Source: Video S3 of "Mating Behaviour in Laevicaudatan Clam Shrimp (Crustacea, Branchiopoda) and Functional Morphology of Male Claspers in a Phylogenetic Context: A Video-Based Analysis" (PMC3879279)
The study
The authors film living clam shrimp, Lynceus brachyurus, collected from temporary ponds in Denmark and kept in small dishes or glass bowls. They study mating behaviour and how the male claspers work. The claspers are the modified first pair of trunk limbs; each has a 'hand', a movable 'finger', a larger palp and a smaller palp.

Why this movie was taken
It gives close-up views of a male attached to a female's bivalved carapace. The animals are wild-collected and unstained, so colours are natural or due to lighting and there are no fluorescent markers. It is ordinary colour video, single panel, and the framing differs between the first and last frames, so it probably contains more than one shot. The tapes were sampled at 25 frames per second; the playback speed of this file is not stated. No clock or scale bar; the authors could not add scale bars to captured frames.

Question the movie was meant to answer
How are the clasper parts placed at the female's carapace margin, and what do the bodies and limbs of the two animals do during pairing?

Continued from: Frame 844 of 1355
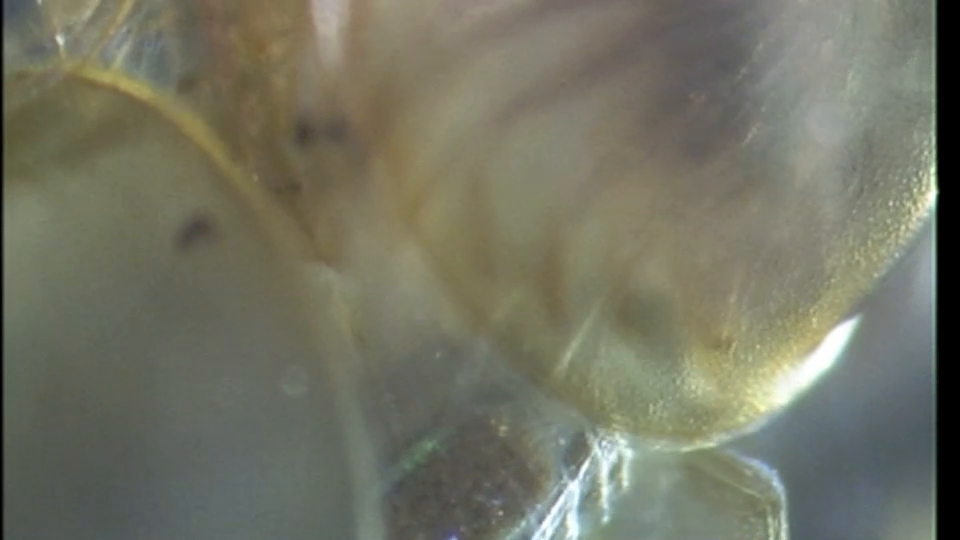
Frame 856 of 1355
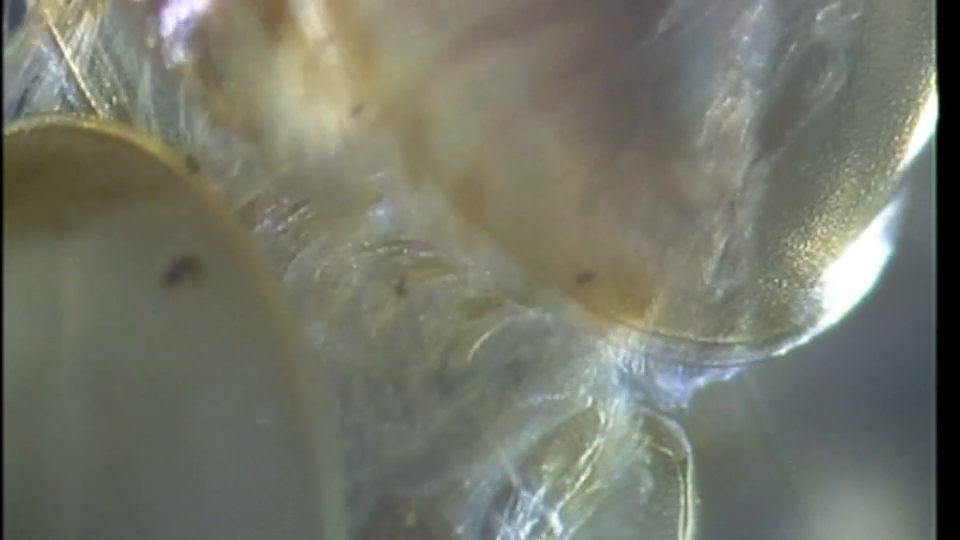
The pair flexes and rolls at its contacts, partly opening the space between their bodies without visible release. From 846 to 856 the female's valve tip rises while the male's smooth dome sinks the opposite way. Between them, a field of fine curved setae comes into view from 850 and is widespread by 856, probably overlapping trunk limbs, although a focus shift may sharpen it. Whose limbs they are is unclear.

A roll of her shell would explain why its margin resolves into two parallel lines, either both valve edges or one thick rim, and why a pale frilled strip appears just outside it. The clear-edged structure below slides toward the dome, yet whitish strands still bridge to her margin. These could be setae or clasper parts; no finger or hand is distinguishable.

The paired-eyed head lifts further than her valve and leaves view after 852. It therefore moves partly independently again, so my attribution of it to the female remains unproven.

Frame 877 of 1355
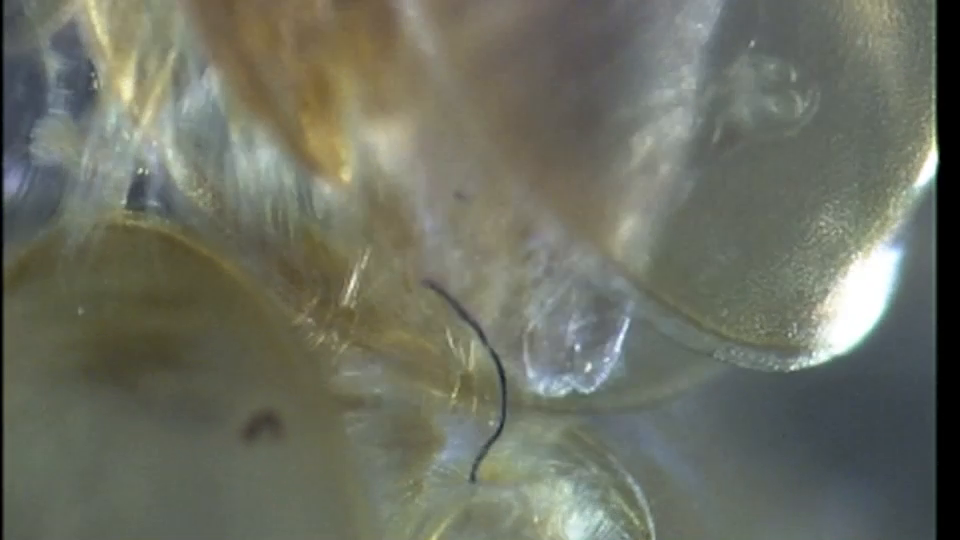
The pair continues to roll open at its contacts, exposing more of the space between the animals without visible release. The male's smooth dome and its dark mark sink together while the female's valve tip stays nearly level, so the bodies pivot relative to each other. From 859 to 874 a pale, bulbous body with a golden arc along its inner side shows below her margin, then drops away. It resembles the rounded free clasper hand of a male in another clip of this study, so it may be a hand, although a bulging carapace edge with a highlight could look the same.

The pale frill at her valve edge resolves by 863 into a thin-walled lobe with a scalloped rim. Between 873 and 877, the fastest step, it shifts inward and a second curved edge appears beyond it. That edge is probably her opposite valve, which would place the lobe near the carapace gape, perhaps as part of a leaf-like limb. Rolling could reveal this as readily as actual gaping.

Two tufts of stiff setae emerge beside the dome, and the dark fibre reappears from 863. They resemble the early fans, supporting concealment rather than release, but no finger can be identified with confidence. An amber, tapering tip near the setose limbs may be a rostrum, though no eyes confirm it.

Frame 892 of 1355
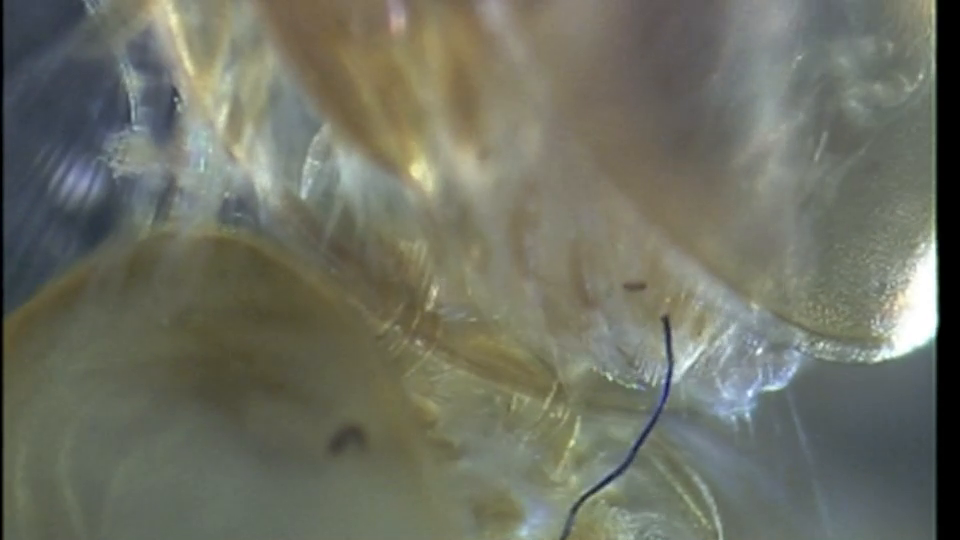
A leaf-like trunk limb swings outward through the carapace gape, probably the female's since it emerges between her valve edges, although the male's limb could reach there too. The scalloped lobe dips slightly by 879, then sweeps along her margin between 882 and 889, outpacing both the dome and her valve. By 892 it protrudes beyond the edge, whereas at 877 that edge still enclosed it. This independent stroke makes rolling alone an inadequate explanation. A second lobe with a fine setal fringe and a small dark mark follows, plausibly the next limb in a series, consistent with ventilatory or feeding strokes.

The foreign fibre's upper end is carried the same way, so the limb or its current probably drags it.

The amber bar with stiff setae does not join the stroke. It lies along her far valve margin with a setal tuft at each end, just as the amber strip between the two fans did in the opening views. That fits a braced clasper part, the tufts being palps, better than an antenna. The bodies shift together without visible separation.

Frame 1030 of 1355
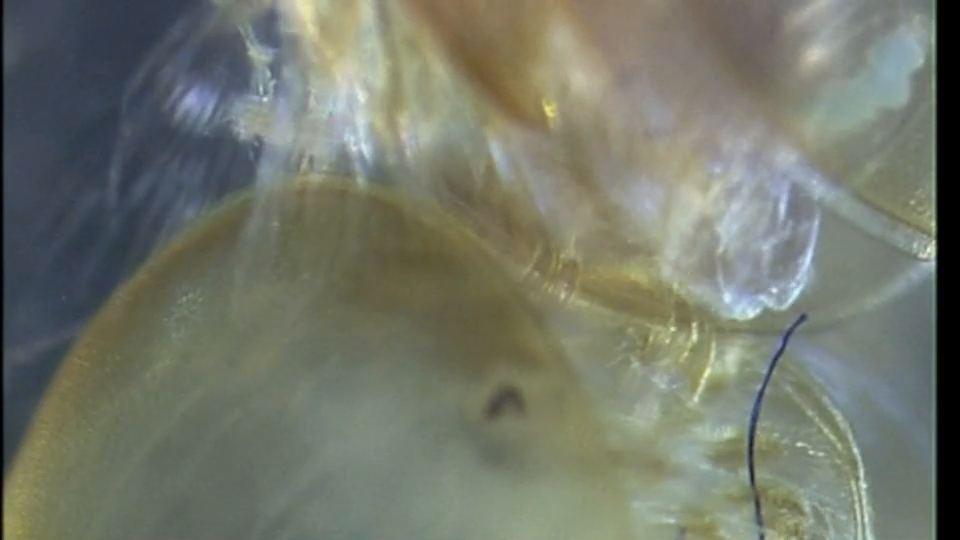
The female's leaf-like limb beats steadily through the carapace gape while the clasper part stays in place. The scalloped lobe stands outward near 892, 913, 937, 963, 988 and 1015 and is drawn in near 901, 925, 946, 973, 1000 and 1027. That is one stroke about every 25 frames, roughly one per second if played at 25 frames per second. The small dark mark and the fringed tissue behind the lobe appear with each outward swing and are hidden on each return, so neighbouring limbs or a shared base probably move with it. A sustained rhythm of this kind fits ventilation or feeding better than an attempt to push him off.

The fibre's upper end still sways, most clearly up to about 920, as if the limb or its current catches it. The second curved edge shows clearly each time the lobe is in and is partly covered each time it is out, so overlap explains its coming and going without any gaping.

The dome, amber bar, clear-edged structure and female's tissues shift together by broadly similar amounts, so the animals remain coupled. The second edge runs in to the setose amber bar, which therefore seems to lie along her far valve margin. That position supports the clasper-palp reading, but no hand or finger is visible to settle it.

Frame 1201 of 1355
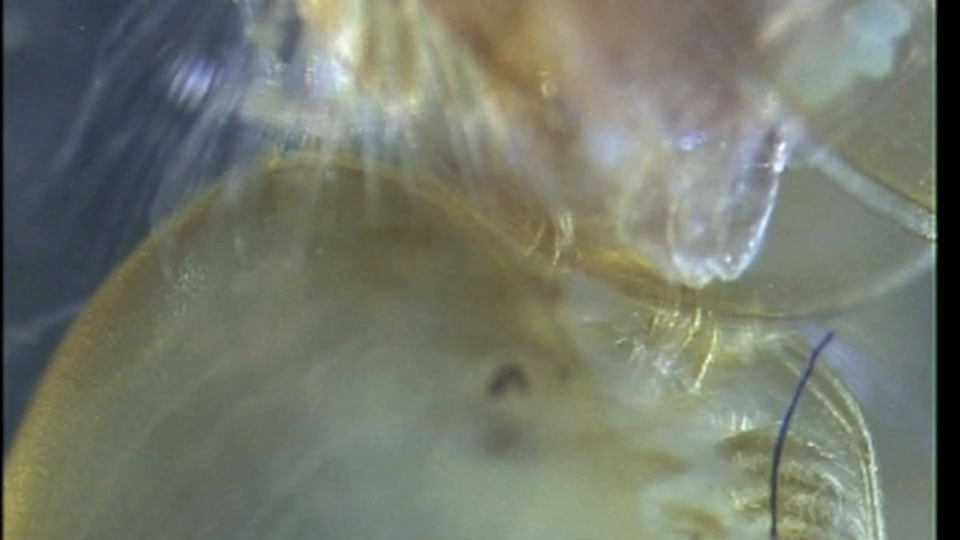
The female's leaf-like limb keeps beating within her carapace gape while the likely clasper stays seated on her far valve margin. From 1030 the lobe makes about six more strokes, standing outward near 1044, 1070, 1098, 1128, 1157 and 1188 and drawn in near 1056, 1083, 1112, 1140, 1170 and 1200. Each stroke takes about 28 to 29 frames, slightly longer than before. Her two margins shift much less and keep a similar gap, so this is limb movement more than rolling or gaping. Sustained strokes fit ventilation or feeding.

The amber bar and its two tufts follow the small shift of the far margin without joining the strokes, further favouring braced palps over an antenna; the bar is hidden when limb tissue swings across it and returns in place each time. The finger remains hidden.

Stacked setose bands sharpen inside the clear-edged structure below, resembling serial trunk limbs, which supports reading that structure and the dome as the male's two valves with his clasper emerging between them. These bands move in their own faster rhythm, repeating about every 9 frames or less, so his limbs beat at least three times for each of her strokes. Two animals held at one margin thus keep independent limb rhythms.

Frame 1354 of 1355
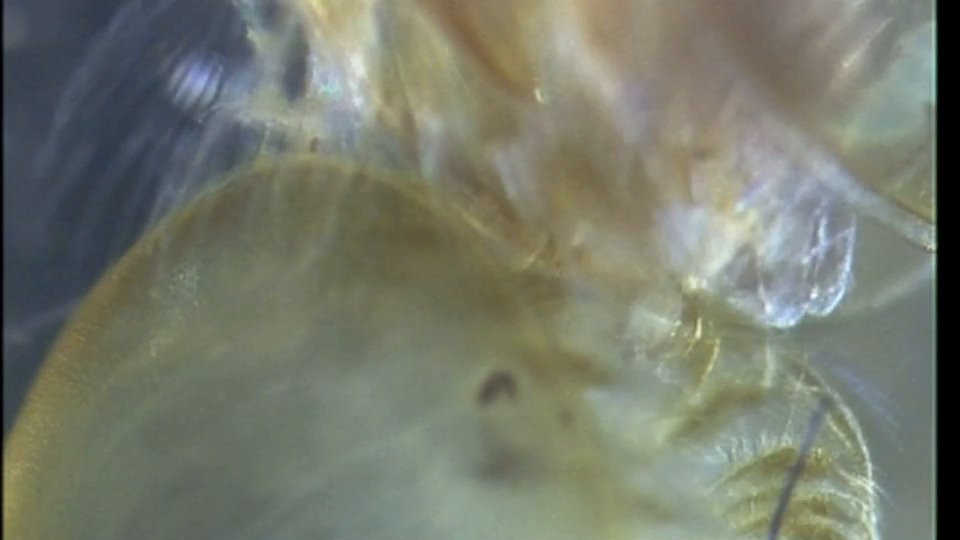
The female's leaf-like limb goes on beating within her carapace gape to the end of the film, while the pair stays coupled. The scalloped lobe is drawn in near 1200, 1230, 1261, 1292 and 1327 and outward near 1218, 1248, 1280, 1311 and 1350. Each stroke now takes about 31 frames, so her rhythm has slowed gradually from the 25 frames of its first measured strokes, near 1.0 to 1.25 seconds if played at 25 frames per second. The small dark mark and pale tissue behind the lobe appear with the outward swings, so a neighbouring limb or the shared limb base probably moves with it. Ventilation or feeding remains the likeliest function.

The amber bar is covered when tissue swings across it and reappears in place near 1231, 1261, 1292 and 1330. Its setal tufts stay near her far margin throughout, so the concealment is overlap, not release, and braced clasper palps remain plausible.

The stacked setose bands in the lower animal keep shifting several times during each of her strokes, so the male's own trunk limbs probably go on beating too. His hand and finger remain unresolved.

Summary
Clasper and trunk limbs divide the work: the male holds the female's carapace while both animals' other limbs keep moving. From frames 1 to 574, two fans of stiff setae, probably his palps, stay at her valve margin through shifts and a slight turn (367–409), while his nearby limbs splay and gather in a regular fast beat, one stroke about every 8 frames or fewer. A scalloped lobe, probably her limb, is almost still in the closely followed stretch, 463–574. In branchiopods such strokes drive water for swimming, feeding and ventilation. At about 574–592 the animals roll together in one continuous movement, and a rounded translucent body covers the fans. From 592 to 844 a setose tuft nears her shell and withdraws, settling into a slow cycle of about 27–30 frames, while the animals flex without visibly separating. From 846 to 877 the space between them reopens, showing an amber bar flanked by two setal tufts, much as at the start. From 879 to 1354 the lobe beats steadily in her carapace gape, slowing from about 25 to 31 frames per stroke, while the bar stays on her far margin. The lower animal's dome and clear-edged structure are probably the male's two valves, as in another clip of the study. The clip lasts about 54 seconds if played at 25 frames per second; its true speed is unknown.

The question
The movie answers this partly. It shows contact best at frames 1–574 and 877–1354: two setal tufts, probably on clasper palps, sit with an amber bar along one female valve margin and move with it. A pale, bulbous body with a golden arc below her margin (859–874) may be the hand. The movable finger cannot be identified, larger and smaller palps cannot be told apart, and the pinch itself is never seen, so how the clasper locks is unanswered. Behaviour is clearer: the bodies shift, roll and flex without visible release, the male's limbs beat fast (1–574) and again from about 1030, and the female's probable limb beats slowly (879–1354). Mating, egg transfer and clear female resistance are not shown.

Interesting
First, the female's probable limb makes some eighteen regular strokes past her valve edge beside the clasper (879–1354), about one per second at 25 frames per second. Clasping may leave ventilation or feeding largely intact. I am confident of the rhythm, less sure of its owner or function. Comparing limb rates and particle-traced flow in single and paired females would test this.

Second, the partners' limbs are not locked to one rhythm. Late in the film the male's stacked setose limbs move about every 9 frames or less while her lobe takes about 28 to 31. Early on, his limbs beat fast while her lobe barely moved. Each animal probably drives its own limbs independently. Frame spacing leaves his exact rate open; high-speed filming of both would settle it.

Third, between 670 and 757 the setose tuft and a grey shape behind her valve alternate in a slow cycle much closer to her later limb rhythm than to his early beat. Her limbs may rock the pair or move the grey shape, while he slows or holds his own; a limb of his passing behind her valve could mimic this. Confidence is moderate for the shared tempo, low for the cause. Synchronised two-angle filming with limb tracking could separate these.

